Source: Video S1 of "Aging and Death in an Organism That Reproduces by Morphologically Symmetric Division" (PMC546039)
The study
The authors follow individual Escherichia coli cells through repeated divisions by automated time-lapse fluorescence microscopy. Each rod divides in the middle, so each progeny cell has one pole just made at that division (new pole) and one left from an earlier division (old pole). They ask whether the pole a cell inherits matters for its growth, reproduction and survival.

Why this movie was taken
It is the sample film of the raw recordings, one of 94 colonies used for lineage tracking. Wild-type strain MG1655, modified to express yellow fluorescent protein throughout the experiment (IPTG in the medium), grows on LB-agarose in a sealed cavity slide at 30 °C. Single panel, greyscale: bright is YFP fluorescence, marking whole cells; poles are not labelled. It starts from one cell. 100X magnification; 114 frames over 305 min, every 4 min for the first 40 frames, then every 2 min. No clock or scale bar is visible in the frames supplied; original images were 0.064 µm per pixel, but the scale of this file is not stated.

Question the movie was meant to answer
How do the descendants of a single cell grow, divide and become arranged over time, and can each be followed from frame to frame?

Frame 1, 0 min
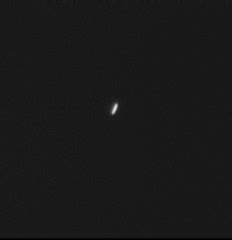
A single *Escherichia coli* rod is the founder of the colony, lying alone on nutrient agarose with free surface all round it. From other work, such a rod lengthens at nearly constant width by inserting new peptidoglycan along its side wall, while the polar caps stay almost inert. It copies and segregates its chromosome, and an FtsZ ring, kept at midcell by the Min system and nucleoid occlusion, then directs the septum that cuts it in two. Each septum becomes two new poles, so every daughter pairs a fresh pole with an inherited one, and cells that look symmetrical differ in pole age. The experiment asks whether that difference affects growth and survival. Poles are unlabelled, so their ages must be deduced by following every division; the founder's own pole history is unknown, and old and new poles can be told apart only among its descendants.

At present the cell is a short, straight rod, lit along its length by YFP, so it has already made the reporter and holds it inside an apparently intact envelope. No midcell constriction is resolved, which suits a cell early in its cycle, though a shallow septum could be missed here. One frame cannot show whether it is growing yet.

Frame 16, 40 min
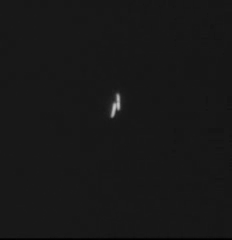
The founder has grown and divided once, giving two daughters and the colony's first poles of known origin. It lengthens at nearly constant width, as expected of side-wall growth, and by about 22 min a midcell YFP dip marks the constricting septum. By 24 min this is a clear gap with a kink, so the halves hinge on a closed or nearly closed septum. At the stated 4 min per frame that is about 32 to 36 min, and the 40 min label is 60 min. The founder elongates with a doubling time of roughly 40 to 45 min. Its septum is slightly off centre: one daughter starts about 15% longer, yet both lengthen about 1.6-fold by 40 min, so their growth rates match.

By 40 min the daughters lie partly side by side. From about 32 min their outer, founder-derived ends stay almost the same distance apart while both cells grow, so growth drives the inner, new poles past each other. In other *E. coli* microcolonies, stronger adhesion at old poles drives such rearrangement after septation [PMC5856753]; adhesion and agarose confinement probably act here too. A faint YFP dip within the longer daughter might be early constriction, but is not conclusive.

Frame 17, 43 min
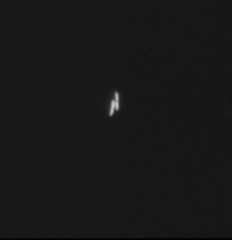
The two daughters keep elongating, and the new length goes into sliding alongside each other. Each cell looks slightly longer than at 40 min, roughly in line with a few minutes of exponential growth, though glow around the cells makes such a small gain approximate. The distance between their outer, founder-derived poles has barely changed, while the new poles have moved further past each other and the shared flank has lengthened. Side-wall insertion is probably driving this, with adhesion to each other and to the agarose holding the pair together. The sliding shows that no septal link still fixes the new poles end to end.

The faint YFP dip persists near the middle of the cell that had it, which makes early constriction somewhat more likely, but no second division is resolved. The pair still counts as two cells, and continuity between frames keeps both identities and their pole assignments clear.

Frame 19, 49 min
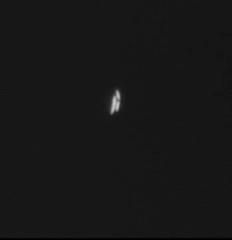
One of the two daughters has completed, or nearly completed, its own division, while its sister is still growing undivided. The midcell dip in its YFP deepens to a notch by 46 min and a distinct gap by 49 min, confirming the suspected constriction. The cell also kinks there, its halves tilting toward the sister, so the septum is now acting as a hinge. Growing halves pushing on each other, with contact along the sister resisting, probably cause the bend. Whether the cytoplasms are fully sealed apart is not resolved.

The sister lengthens by perhaps 15 to 20%, in about 8 min at the stated 4 min per frame, without a clear pinch. It is still about a tenth shorter than its dividing sibling, having started smaller, which probably explains the lag.

Pole ages now differ among descendants: the outer half keeps a founder pole, the half beside the sister keeps the pole from the first division, and both gain new poles at the septum.

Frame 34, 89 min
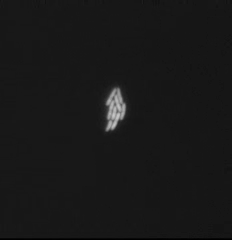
The colony grows from three cells to eight as each branch of the lineage completes another division. The lagging sister shows a septal gap by 57 min, making four cells, and divides off centre: its lower half takes only about 40% of the length. The inner half of the other daughter follows by 70 min, the outer half and the sister's upper half by 76 min, and the sister's lower half by about 78 to 81 min. At the stated 4 min per frame these cells divide about 28 to 40 min after birth, and colony area doubles about every 32 min, rapid growth on rich medium. By 89 min there are still eight resolved cells, but several already carry midcell YFP dips, so the next round is beginning.

In both pairs the half that kept a founder pole divided after its sibling. That could reflect pole age, but both late halves were also born shorter, the sister's lower half clearly and the outer half only slightly, and two pairs cannot separate the effects.

Once the outer half's septum separated, its new pole swung outward. Later, end-to-end siblings also slip sideways into flank contact, probably because elongation compresses and buckles the chains. The patch therefore widens as well as lengthens, yet each cell remains traceable.

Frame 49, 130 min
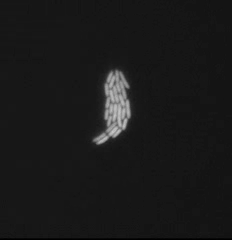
The colony keeps growing exponentially, rising from eight cells to roughly 25 to 28, although tight flank contacts make the count approximate. Its area grows about 2.5-fold, which over the 42 min given by the stated 4-then-2-min schedule is a doubling time near 31 min, in keeping with the earlier 28 to 40 min cycles. Most of the eight cells have split by 94 to 97 min, but divisions are now staggered. Of the paired cells at the lower tip, the one on the concave side shows a septal gap by about 105 min, whereas its partner, itself born only at about 95 min, elongates undivided until about 119 to 124 min. Differences in birth time and size are probably eroding synchrony.

The patch lengthens more than it widens because the cells remain mostly parallel, so their axial growth adds up. At the lower tip, the elongating pair swings outward onto free agarose, and its new septa leave inherited poles leading. A cell near the upper tip also splays outward, probably under pressure from its neighbours. No cell visibly loses YFP or stops growing, so any pole-age effect must be subtle here and needs tracked growth rates.

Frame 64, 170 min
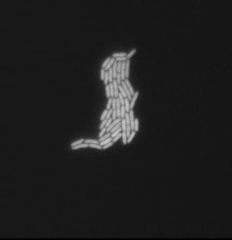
The colony keeps growing without a visible lag, roughly from 25-30 to 50 or so cells, as elongation in the crowded interior shoves edge cells into new orientations. The stated schedule of 2 min per frame makes this interval 30 min, and colony area doubles within it, so a doubling time of about 29 min matches or slightly betters the previous interval. Crowding has not slowed growth.

In the lower tail both paired cells divide, the upper showing a septal gap by about 148 min and its neighbour by about 165 to 168 min. Their daughters keep the leading inherited poles outward, and the two files arch as they push against the main body.

The splayed upper cell rejoins its neighbours, while tip cells tilt and two come to lie across the ends of the files. Pressure from those files, with little side support, probably turns them. Interior cells stay mostly parallel but form oblique domains, suggesting that compression is buckling the files. All cells retain YFP.

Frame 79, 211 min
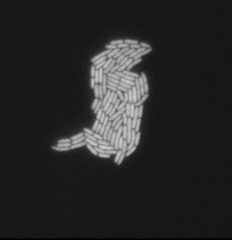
The colony roughly doubles again, from 50-60 to probably 110-120 cells, and interior growth now reorganises whole blocks of cells. On the 4-then-2-min schedule this interval is about 30 min, so crowding has not visibly slowed growth.

In the upper body, a steeply tilted block rotates progressively until it lies nearly crosswise by 211 min. Its cells stay parallel as they turn, so elongation compressing the files is probably buckling them collectively, as the oblique domains at 170 min suggested. The block now lengthens sideways and the body widens markedly. Cells above it also tilt and overhang, leaving a cleft of free agarose beside the flank.

In the tail, an outer cell swings away by about 178 min and then divides, opening a gap that lasts through 197 min. Growth and division bring the cells back into flank contact, three abreast by 200 to 203 min, probably helped by adhesion or surface tension. Cells still appear to form a monolayer with YFP retained, so following them still looks possible, though neighbours need no longer be close kin.

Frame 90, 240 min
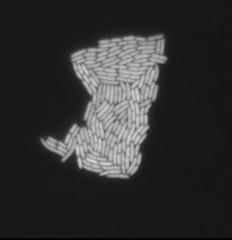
The colony keeps growing at an unslowed pace, probably from 110-120 to 170-200 cells in about 22 min on the 4-then-2-min schedule, while pressure between domains sorts more cells into aligned blocks. The crosswise block and the tilted cells above it lengthen toward each other, closing the cleft by about 229 min and merging into one broad transverse domain. Its sideways growth splays the adjoining flank files outward, so the body flares above a narrower waist. Below it, oblique cells swing upright into a side-by-side palisade by 235 min, probably aligned by confinement and contact with neighbours.

At the lower margin, a protruding pair tips over and lies along the edge by 227 min. The tail folds where its groups meet end to end, as growing files buckle at a junction that resists bending poorly. An upper corner pair turns crosswise late on.

No cell clearly loses YFP, and no second layer is evident, so tracking should still be possible.

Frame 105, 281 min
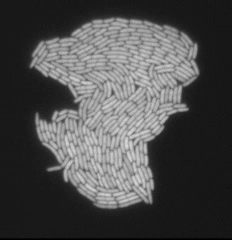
The colony keeps growing at about the same pace, its area doubling to probably 350-400 cells in about 30 min on the 4-then-2-min schedule, so crowding and nutrient supply do not yet visibly limit growth. Because growth pushes along each cell's axis, the two main domains expand differently. The transverse block lengthens sideways into a domed lobe, while upright files extend the lower lobe downward, so the waist stays narrower and the clefts beside it deepen.

The palisade proves temporary: still upright at 254 min, it buckles into tilted, curved groups by 275-281 min, probably squeezed between the lobes. The splayed flank file below the upper lobe swings nearly into line with it.

At the margins, cells turn tangential, as in other confined *E. coli* monolayers, where outward growth rotates edge cells [PMC6180060]. The lower edge becomes a curved, layered band, and a pair arches over file ends beside the tail by 267-275 min. The tail swings upward and joins the body flank to flank, closing its notch.

Most cells keep YFP steady, but one in the lower lobe lengthens undivided from about 262 min and is slightly dimmer than its neighbours by 273-281 min. No second layer is clear.

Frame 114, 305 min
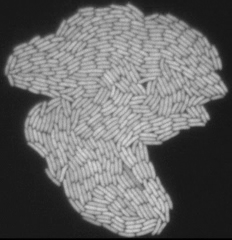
One cell in the lower lobe behaves differently from its neighbours: it lengthens without a visible septum and holds less YFP. Slightly dim at 281 min, it falls to about three quarters of its neighbours' brightness by 305 min, when it is more than twice a typical neighbour's length while cells around it divide. It lengthens roughly 1.6-fold in about 18 min, close to the colony's own pace, so growth continues but division is probably delayed or blocked, perhaps through DNA damage and SOS inhibition of FtsZ, or another defect. Because it elongates faster than it dims, its total YFP still rises; dilution with reduced expression therefore fits better than wholesale leakage, though a slow leak is not excluded. This movie cannot settle the cause, and its pole age was not traced.

The colony otherwise keeps its pace, gaining about half its area in roughly 18 min on the 4-then-2-min schedule. The folded tail bulges outward and meets the upper lobe by about 297-302 min, closing the cleft's inner part. Files also buckle into the lower edge's tangential band, and the upper dome develops a notch. A small void persists where misaligned domains meet, suggesting their rods cannot pack neatly.

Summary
Each *E. coli* rod lengthens at near-constant width and splits near midcell, so every division adds two new poles and conserves two inherited ones. Label times space frames evenly, but growth per frame halves just where the stated schedule changes from 4 to 2 min per frame, so early events are really later (label 49 is about 72 min). The founder divides by about label 24, and its daughters lie partly flank to flank by 40. One daughter divides around 46-49, and its smaller sister by 57. Eight cells are present by 89 and about 25 by 130, with divisions now staggered. From 170 to 211, growth along the cell axes probably buckles interior files, and a block of cells turns crosswise. By 240 it forms a transverse domain above upright files, and the two then expand as separate lobes. The lower tail folds and meets the upper lobe by about 300. At 305 probably 500-600 cells form an apparent monolayer. That is about nine doublings, averaging 33-34 min: roughly 40-45 min in the founder, 31-33 min in the early colony and a steady 29 min or so later, with no slowing from crowding or nutrients.

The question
The movie answers this partly. Growth, division and arrangement are clear. Frames to 89 show one cell becoming eight by lengthening and midcell division, those to 130 show mostly parallel files, and 211-305 show buckling, domain rotation and lobe fusion. Tracking is straightforward by eye to about 130. Later, dark boundaries still outline most cells in the apparent monolayer and motion between frames seems small enough to follow, but I did not trace every lineage, and septa in crowded regions are ambiguous. Pole ages can be deduced only by following divisions. Whether inherited poles affect growth cannot be judged from this one colony by eye; it needs measured growth rates across many lineages.

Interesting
1. One lower-lobe cell lengthens undivided from at least 262, dims from about 273, and at 305 is more than twice a typical neighbour's length with about three quarters of its brightness. It may have blocked division, through SOS or another defect. Its total YFP still rises, so reduced expression with dilution is likelier than gross leakage. The long, dim state is fairly certain; the cause is unknown. Trace its pole age, and repeat with an SOS reporter, FtsZ label and membrane-integrity dye.

2. Aligned domains rotate and buckle, and a small void persists where they meet (305). Similar confined *E. coli* monolayers break into domains with tangential edges [PMC6180060]. Growth pressure acting against adhesion and agarose friction probably drives this. I am confident of the pattern, moderately of the cause. Compare adhesin mutants, short-cell mutants and different agarose stiffness, alongside growing-rod simulations.

3. In the first two sibling pairs to divide (67-81), the half with a founder pole divided later. Other work reports slower elongation in old-pole daughters [PMC11578582], but both late halves here were also born shorter, one because its mother divided about 60:40. Birth size or chance could therefore explain it. Confidence is low. Compare size-matched siblings across many colonies.

